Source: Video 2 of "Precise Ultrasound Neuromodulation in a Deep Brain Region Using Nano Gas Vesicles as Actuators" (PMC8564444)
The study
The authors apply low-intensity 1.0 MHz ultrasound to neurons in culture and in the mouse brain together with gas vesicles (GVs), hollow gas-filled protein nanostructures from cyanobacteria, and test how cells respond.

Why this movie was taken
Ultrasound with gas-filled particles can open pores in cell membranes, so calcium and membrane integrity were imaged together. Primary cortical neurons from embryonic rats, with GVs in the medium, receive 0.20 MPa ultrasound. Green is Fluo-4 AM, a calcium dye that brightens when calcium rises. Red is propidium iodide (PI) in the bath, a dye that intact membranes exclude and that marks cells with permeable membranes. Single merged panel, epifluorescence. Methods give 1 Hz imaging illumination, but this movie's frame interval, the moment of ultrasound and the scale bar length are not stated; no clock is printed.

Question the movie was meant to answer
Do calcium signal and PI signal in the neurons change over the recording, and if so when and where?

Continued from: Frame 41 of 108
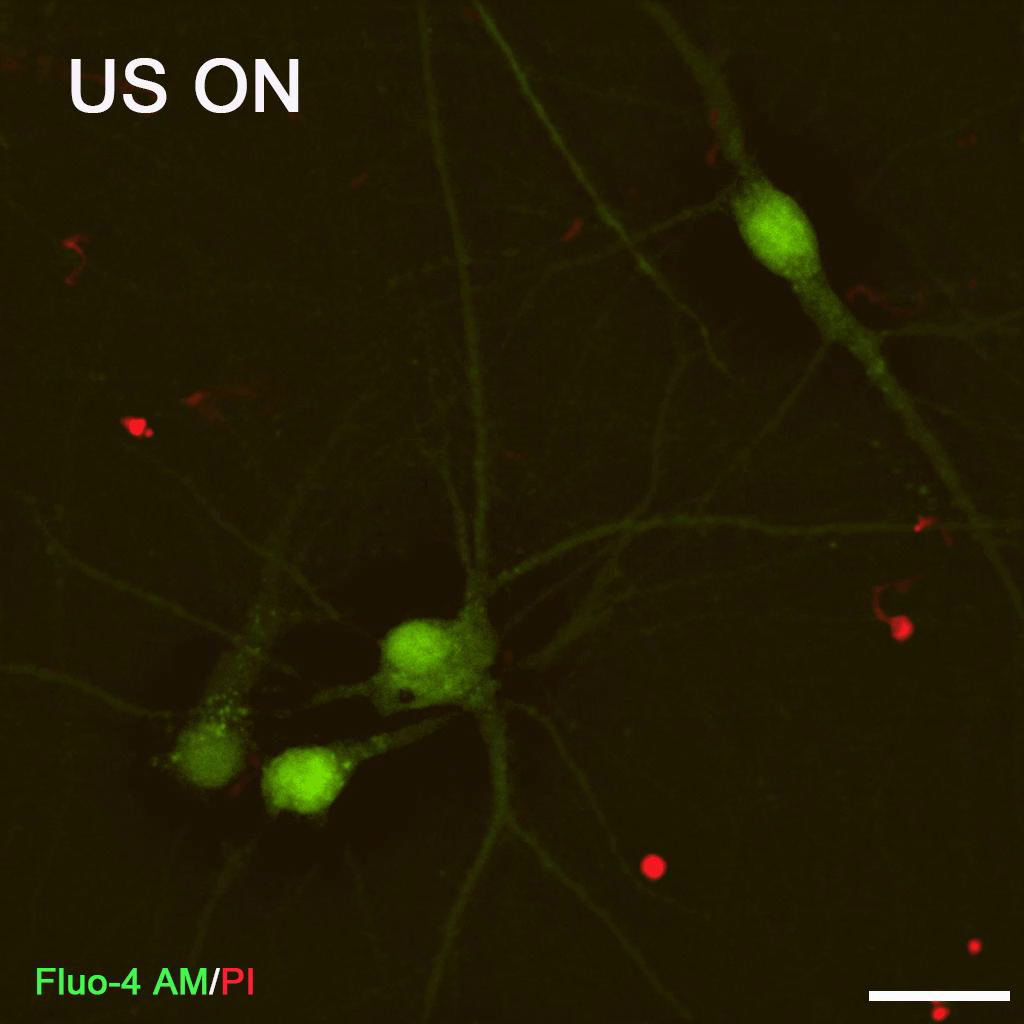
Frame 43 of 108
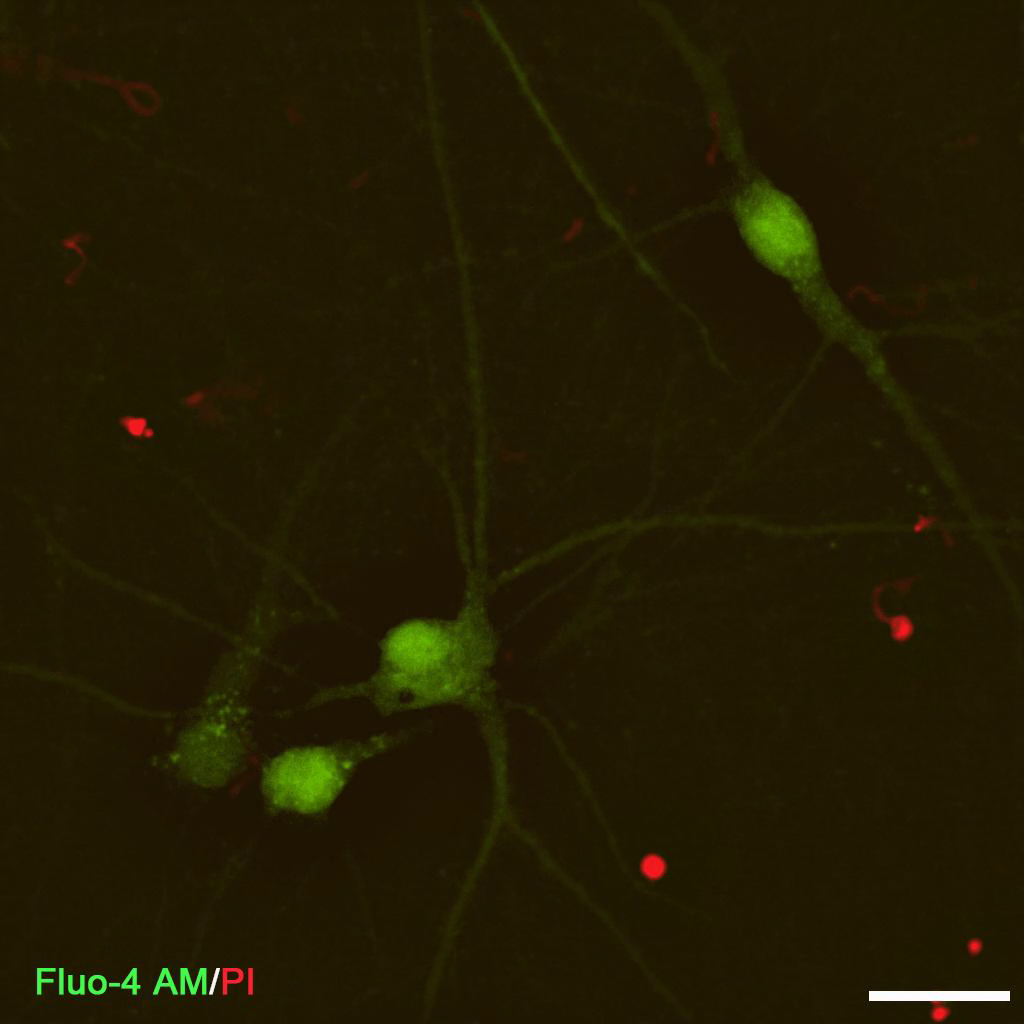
The neurons clear the calcium admitted at the last ultrasound exposure, and no further rise follows in these two frames. The left-hand neighbour loses most of its gain in the first frame, as its specks stand out again, and the fine neurites fade with it. The small round neuron dims more gradually and its process retreats to a speckled stub. Two frames after the label it is already below its level just before that exposure. The elongated neuron falls more slowly still.

The multipolar soma, which barely rose, dims slightly, and its presumed nucleus stays brighter than its cytosol in nearly constant proportion. The delayed second rise seen in this cell after several earlier exposures is absent here, so that component is not obligatory; it may need a larger influx to trigger it.

Neuronal nuclei still exclude PI, and the PI-marked debris is unchanged over these frames.

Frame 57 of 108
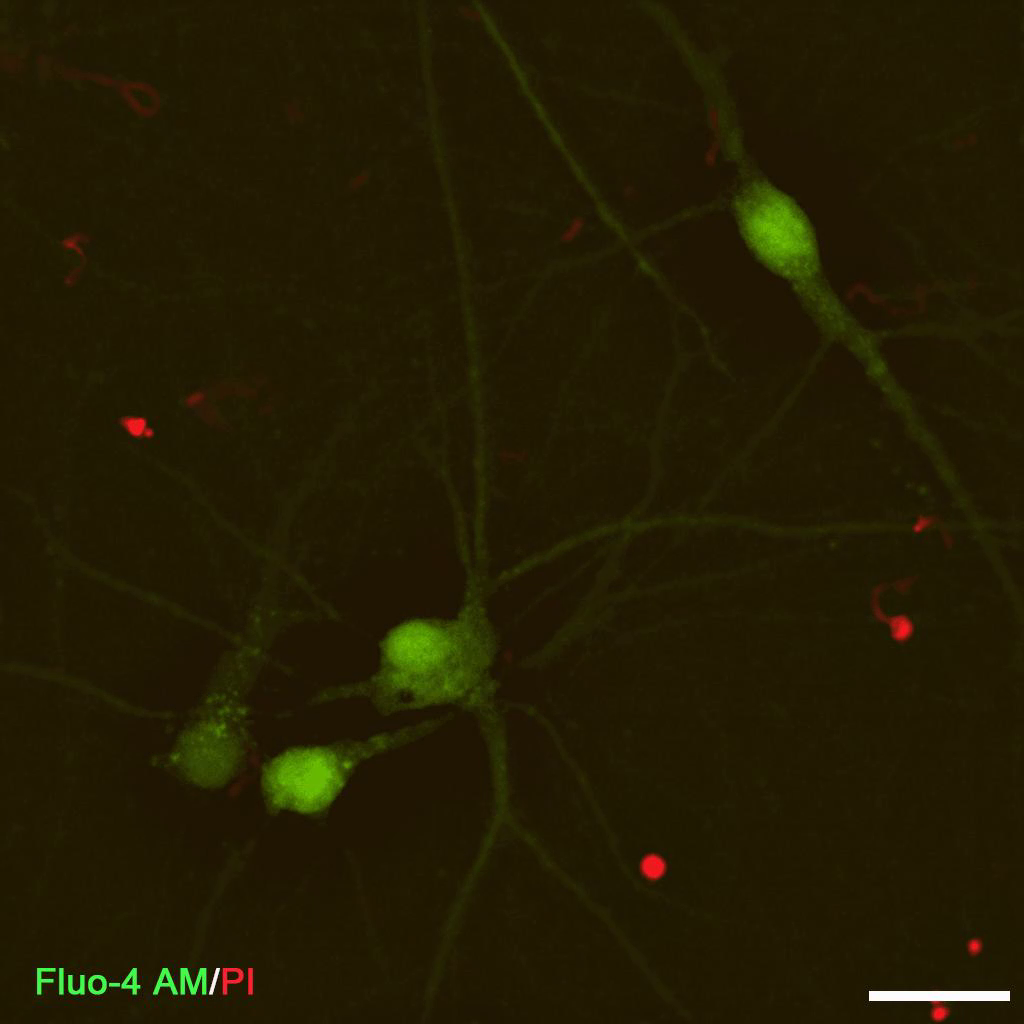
The neurons respond strongly to two more ultrasound exposures, now separated by longer stretches of clearance. After the small round neuron and its neighbour have dimmed, the first label brings a field-wide rise: the round neuron brightens by about three quarters above background, the left-hand neighbour more than doubles, and fine neurites reappear everywhere. Two frames later, without a label, the two smaller somata rebound slightly. Calcium then falls for six frames, before a second label nine frames after the first lifts the same cells almost as much. By the current frame that transient is already clearing, fastest in the neurites and the left-hand neighbour.

The field-wide jumps again follow ultrasound within one frame step, whereas the small rebound may be synaptic or spontaneous network activity. The strong responses after these longer gaps argue against lasting channel inactivation or exhausted calcium entry, and suggest that recovery time helps set the size. The multipolar soma changes least, with its cytosol nearly flat.

Neuronal nuclei still exclude PI, so these further calcium rises leave no detectable lasting permeability.

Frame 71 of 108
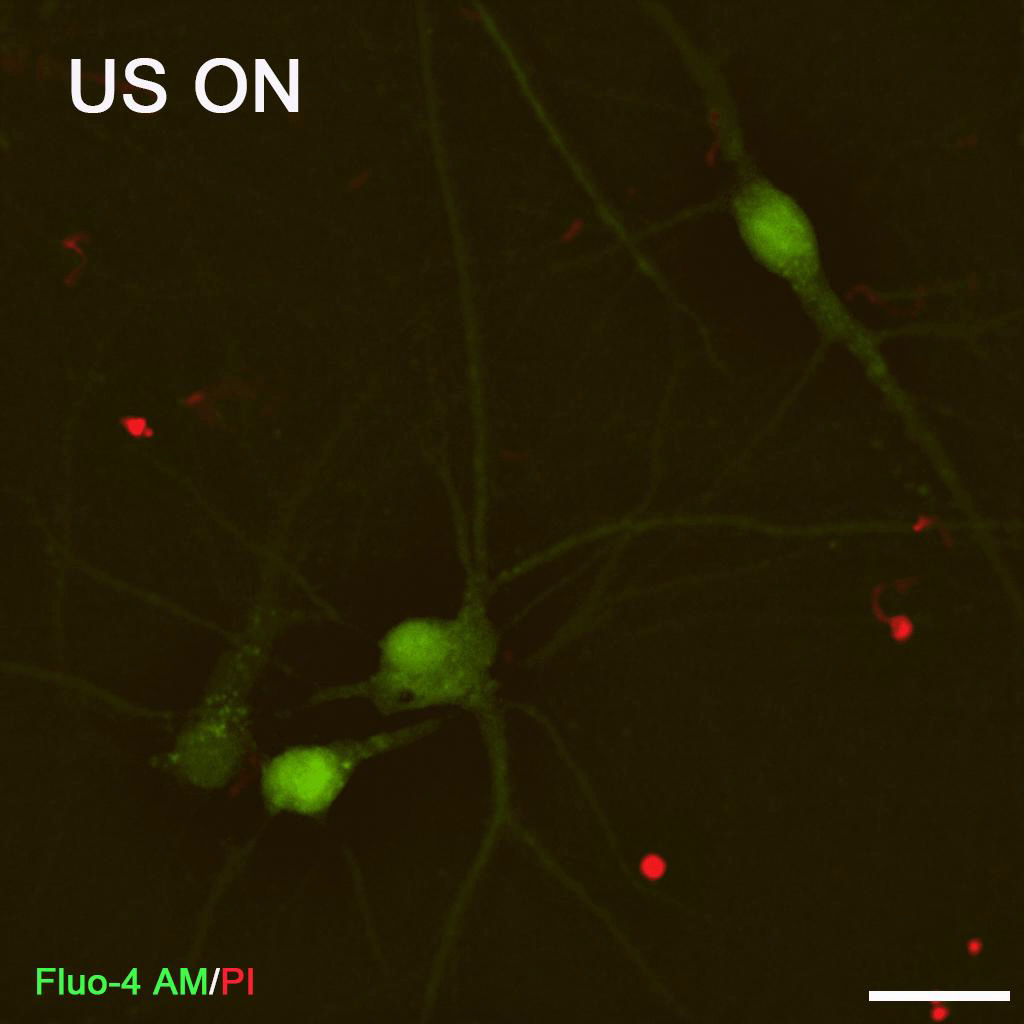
The neurons respond to two ultrasound exposures, then a third reaches little beyond one cell. At the first label the left-hand neighbour nearly doubles, and the small round and elongated neurons and the fine neurites brighten moderately. Five frames later, the second label brings a larger field-wide rise: the neighbour more than doubles and the neurite mesh reappears. Calcium then clears over five frames. Under the current label, only the small round neuron and its process brighten, slightly; the left-hand neighbour, the elongated neuron and distant neurites do not.

A response confined to one neuron suggests that this exposure was near threshold, through weaker drive, fewer intact GVs near most membranes, or incomplete channel recovery. If the network had fired as a whole, the others should have followed.

The small round neuron no longer falls as far between exposures as it did earlier, so its resting calcium is held higher, probably because influx recurs before clearance is complete.

Neuronal nuclei still exclude PI, so no lasting permeability is detectable.

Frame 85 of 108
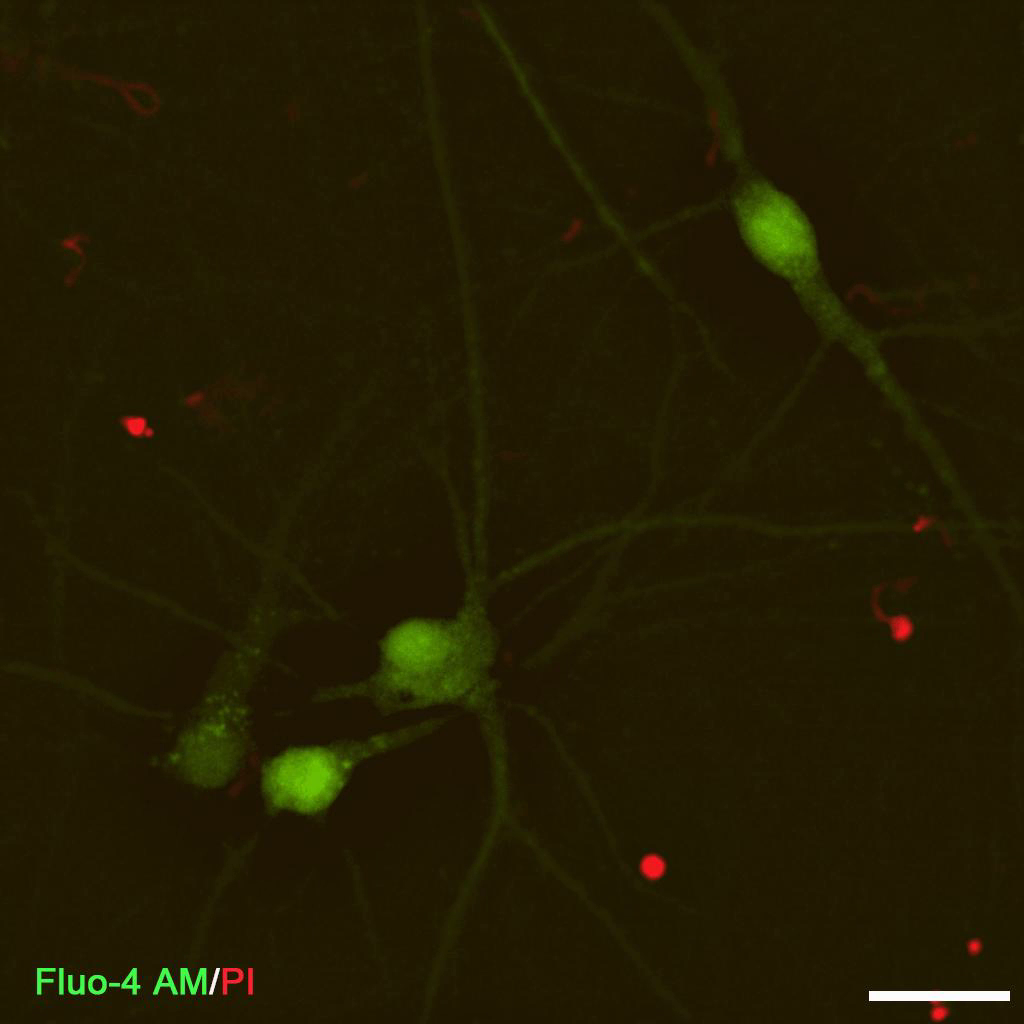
The neurons again take in calcium across the whole field under ultrasound, so the near-absent response at the last label did not mean the pathway was spent. No delayed rise follows that label: over six frames the elongated neuron and the multipolar soma dim slowly, while the small round neuron holds a steady, raised level. At the next label, fine neurites reappear everywhere, including a mesh far from the four somata, and the left-hand neighbour more than doubles. The elongated neuron and the multipolar soma peak one frame later.

The next response is split. Neurites and the left-hand neighbour brighten one frame before the following label, and the somata rise further on the label itself. The early part may be network activity or ultrasound that began slightly before its label, so timing does not tie every rise to the label. Both have largely cleared by the current frame.

The strong rise weakens my suggestion that too few intact GVs remained; the seven-frame gap fits channel recovery better. After that rise the left-hand neighbour keeps about three quarters of its gain one frame later, where it earlier kept about a third, so its clearance may be slowing.

Neuronal nuclei still exclude PI and the debris is unchanged, so even this widespread influx leaves no detectable lasting permeability.

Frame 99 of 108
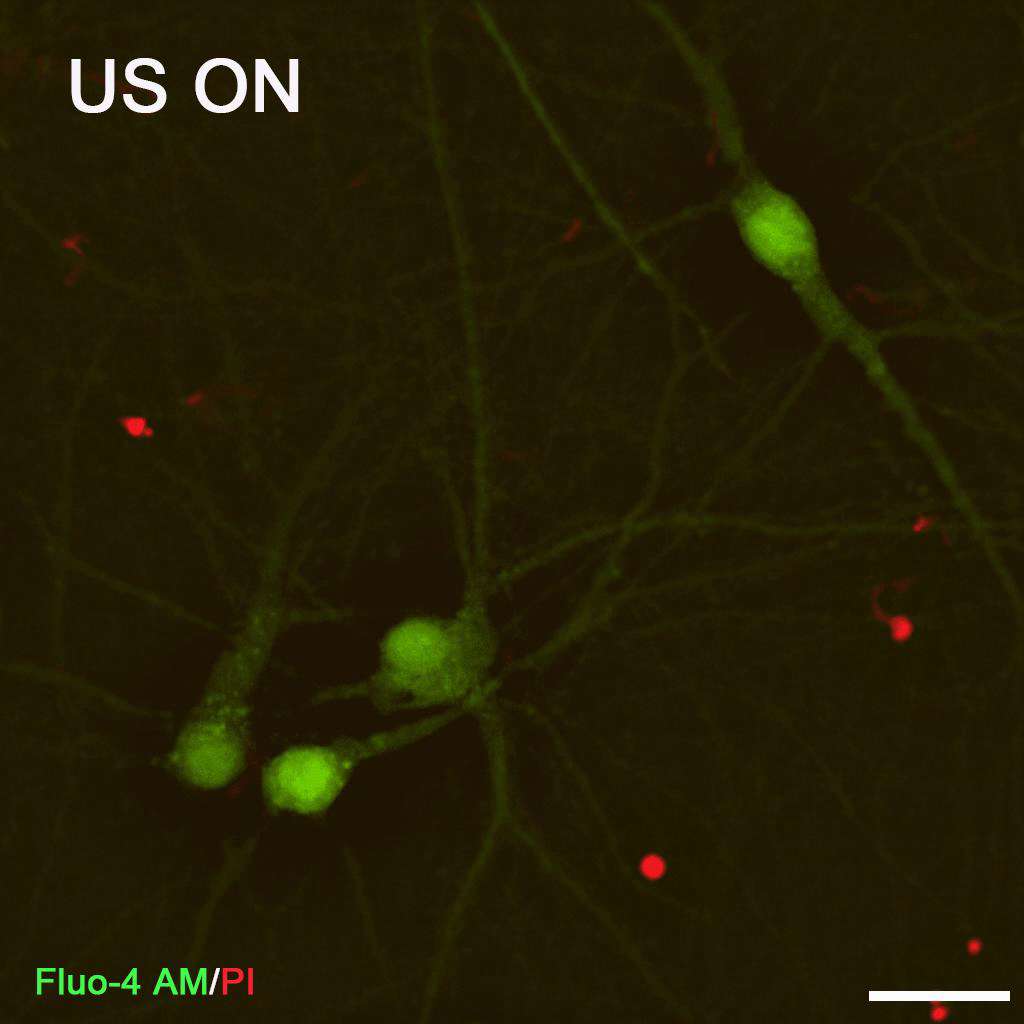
The neurons clear the last load, then take in calcium at three ultrasound exposures of shortening spacing. Fine neurites sink and the small round neuron dims over about five frames. The first label then brings a field-wide rise, in which the left-hand neighbour more than doubles and the distant mesh fills in. It clears over four frames. A second label, five frames after the first, gives a similar rise, and the third follows after only three frames, before the neighbour has recovered. This last exposure adds about half as much in the neighbour and in the neurites as the one before, and little in the elongated neuron.

The left-hand neighbour now keeps most of its gain from one frame to the next, so calcium sums in this cell and its soma brightens more evenly, partly masking its specks. Weaker pumping, saturated buffers or continuing activity after each exposure could explain this.

The multipolar soma changes little beside its neurites, consistent with influx weighted toward thin processes.

Neuronal nuclei still exclude PI, so the response persists late in the recording without detectable lasting permeability.

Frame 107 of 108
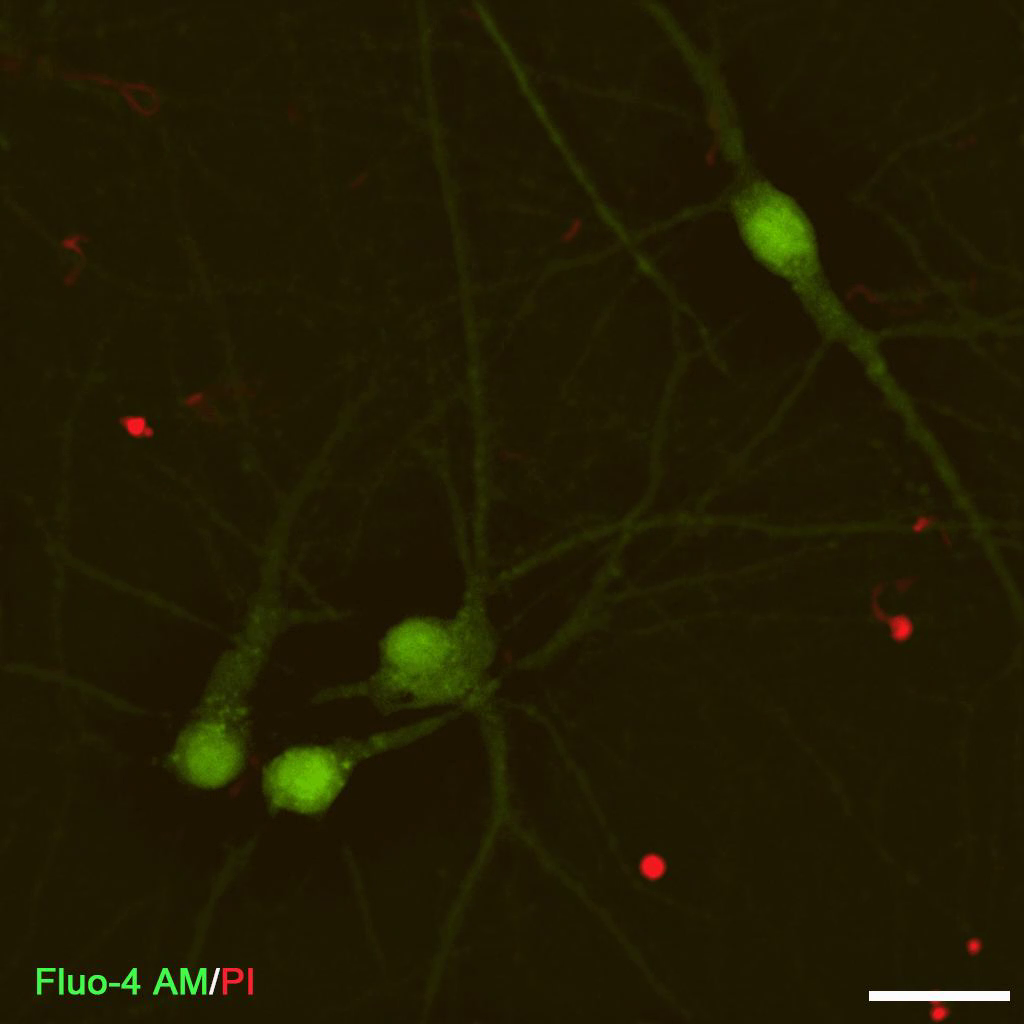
The neurons no longer clear their calcium fully, because exposures come close together. Two more ultrasound labels fall in this interval, four frames after the last one and then two frames later. Each gives a small rise: the left-hand neighbour's soma steps up most, the fine neurites a little, and the small round and elongated neurons slightly. A further small rise in the neighbour and the neurites occurs between labels, so some network activity may contribute. The distant neurite mesh dims only partly between these events and stays well above its earlier low level.

The left-hand neighbour climbs in steps and hardly falls between them, so its soma ends brighter and more even than before. Summation with slowed clearance explains this more simply than calcium spreading in from its process, which stays bright as well. The small round neuron meanwhile drifts down, so the slowing is not shared by every cell.

The small responses after short gaps fit incomplete channel recovery.

All four neuronal nuclei still exclude PI, and the debris pattern is unchanged. Calcium has risen repeatedly without detectable lasting permeability. This favours channel-mediated entry, though brief resealing pores, and PI staining after the recording, remain possible.

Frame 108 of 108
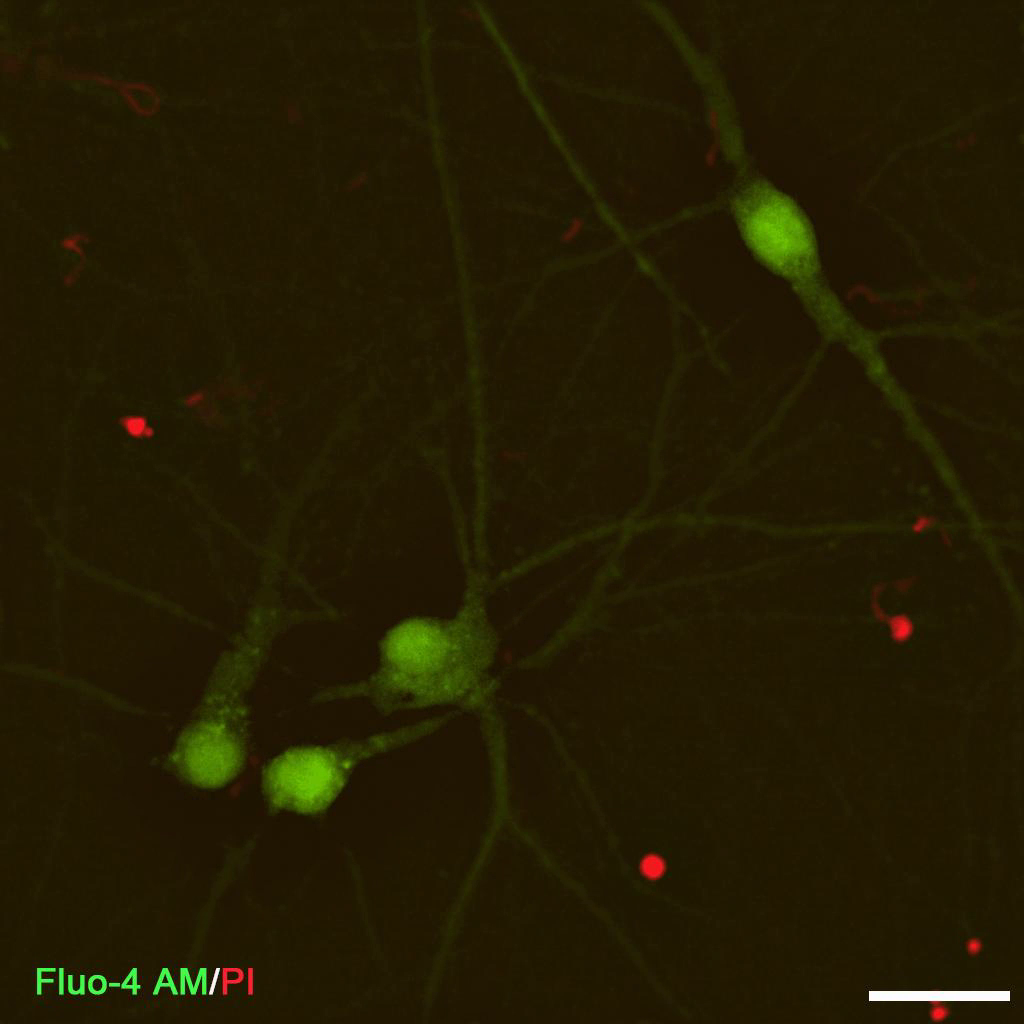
The neurons still hold raised calcium as the recording ends, and one frame step changes almost nothing. The left-hand neighbour's soma, its process and the fine neurites all stay close to their previous level, three frames after the last ultrasound label. After the first exposure, the same soma had lost nearly all its gain in that time. Clearance in this neuron has therefore slowed, or continuing activity is replacing what it removes; one frame cannot separate these. The small round neuron also barely changes, so the movie stops before recovery is seen.

No neuronal nucleus has taken up PI, and no new PI-marked body has appeared. Calcium rose repeatedly, nearly always within one frame step of the ultrasound label, with no detectable lasting permeability. Without a recording lacking GVs, this movie alone cannot show that GVs caused the rises, and dye exclusion does not identify the channels involved.

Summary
These neurons hold cytosolic calcium low, admit it in brief bursts under ultrasound, and clear it, probably with plasma-membrane pumps, sodium-calcium exchange and ER uptake. Times are frame numbers, because the interval is not given. Before ultrasound (frames 1 to 8), Fluo-4 is dim and the four neuronal nuclei exclude PI. At the first label (frame 9), calcium rises in all four somata and in neurites within one frame step, up to about threefold above background. Neurites lose more than half of this in one frame; the multipolar soma peaks two frames late. Twenty exposures are labelled. Those four frames apart (18 to 38) make calcium sum, so the level left between exposures roughly triples in the small round neuron and then stops climbing. Later responses vary: strong at frames 47, 56, 65, 78, 91 and 96, smaller at 41, 60, 83, 99, 103 and 105, and nearly confined to one cell at 71. At frame 108 recovery is incomplete. No neuronal nucleus stains with PI.

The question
The movie answers this largely. Calcium changes: Fluo-4 rises in somata or neurites in the same frame as every ultrasound label, clearly in several cells at 19 of 20, and falls between. Larger responses tend to follow longer gaps. Small rises also occur without a label (frames 49, 82, 101), and the one at frame 82 precedes a label by one frame, so some network activity or imprecise labelling is possible. PI does not detectably change in the neurons: all four nuclei exclude it from frame 1 to frame 108. Existing PI-marked debris brightens by about a third between frames 17 and 33, gradually, and then holds; this may be dye binding or imaging drift, and is too small to account for the neurons' calcium rise. The result argues against large, lasting pores in these cells, but not against brief or small pores or later staining. Without recordings lacking GVs or ultrasound, the role of GVs and the entry route remain unresolved.

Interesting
The left-hand neighbour appears to lose its ability to clear calcium. One frame after an exposure it keeps about a third of its rise at frames 9 to 38, about three quarters at frame 78 and most at frames 96 to 105, while the small round neuron shows no such trend. Pump fatigue, saturated buffers or its own continued firing could explain it. Confidence is high in the slowing, low in the cause. Longer imaging, with tetrodotoxin or synaptic blockers, would help.

The multipolar soma often brightens again two frames after an exposure (frames 11, 28, 32, 36), when neurites are already dimming. Delayed ER release or prolonged firing are candidates. Confidence is moderate; thapsigargin or ryanodine, and tetrodotoxin, would separate them.

The multipolar neuron's presumed nucleus is nearly twice as bright as its cytosol at the start and almost three times later, yet both rise and fall together. Brighter nuclear Fluo-4 is likelier than slow nuclear clearance, since calcium crosses the nuclear envelope freely in hippocampal neurons (PMC1950097). Confidence is moderate; a nucleus-targeted ratiometric sensor would test it.

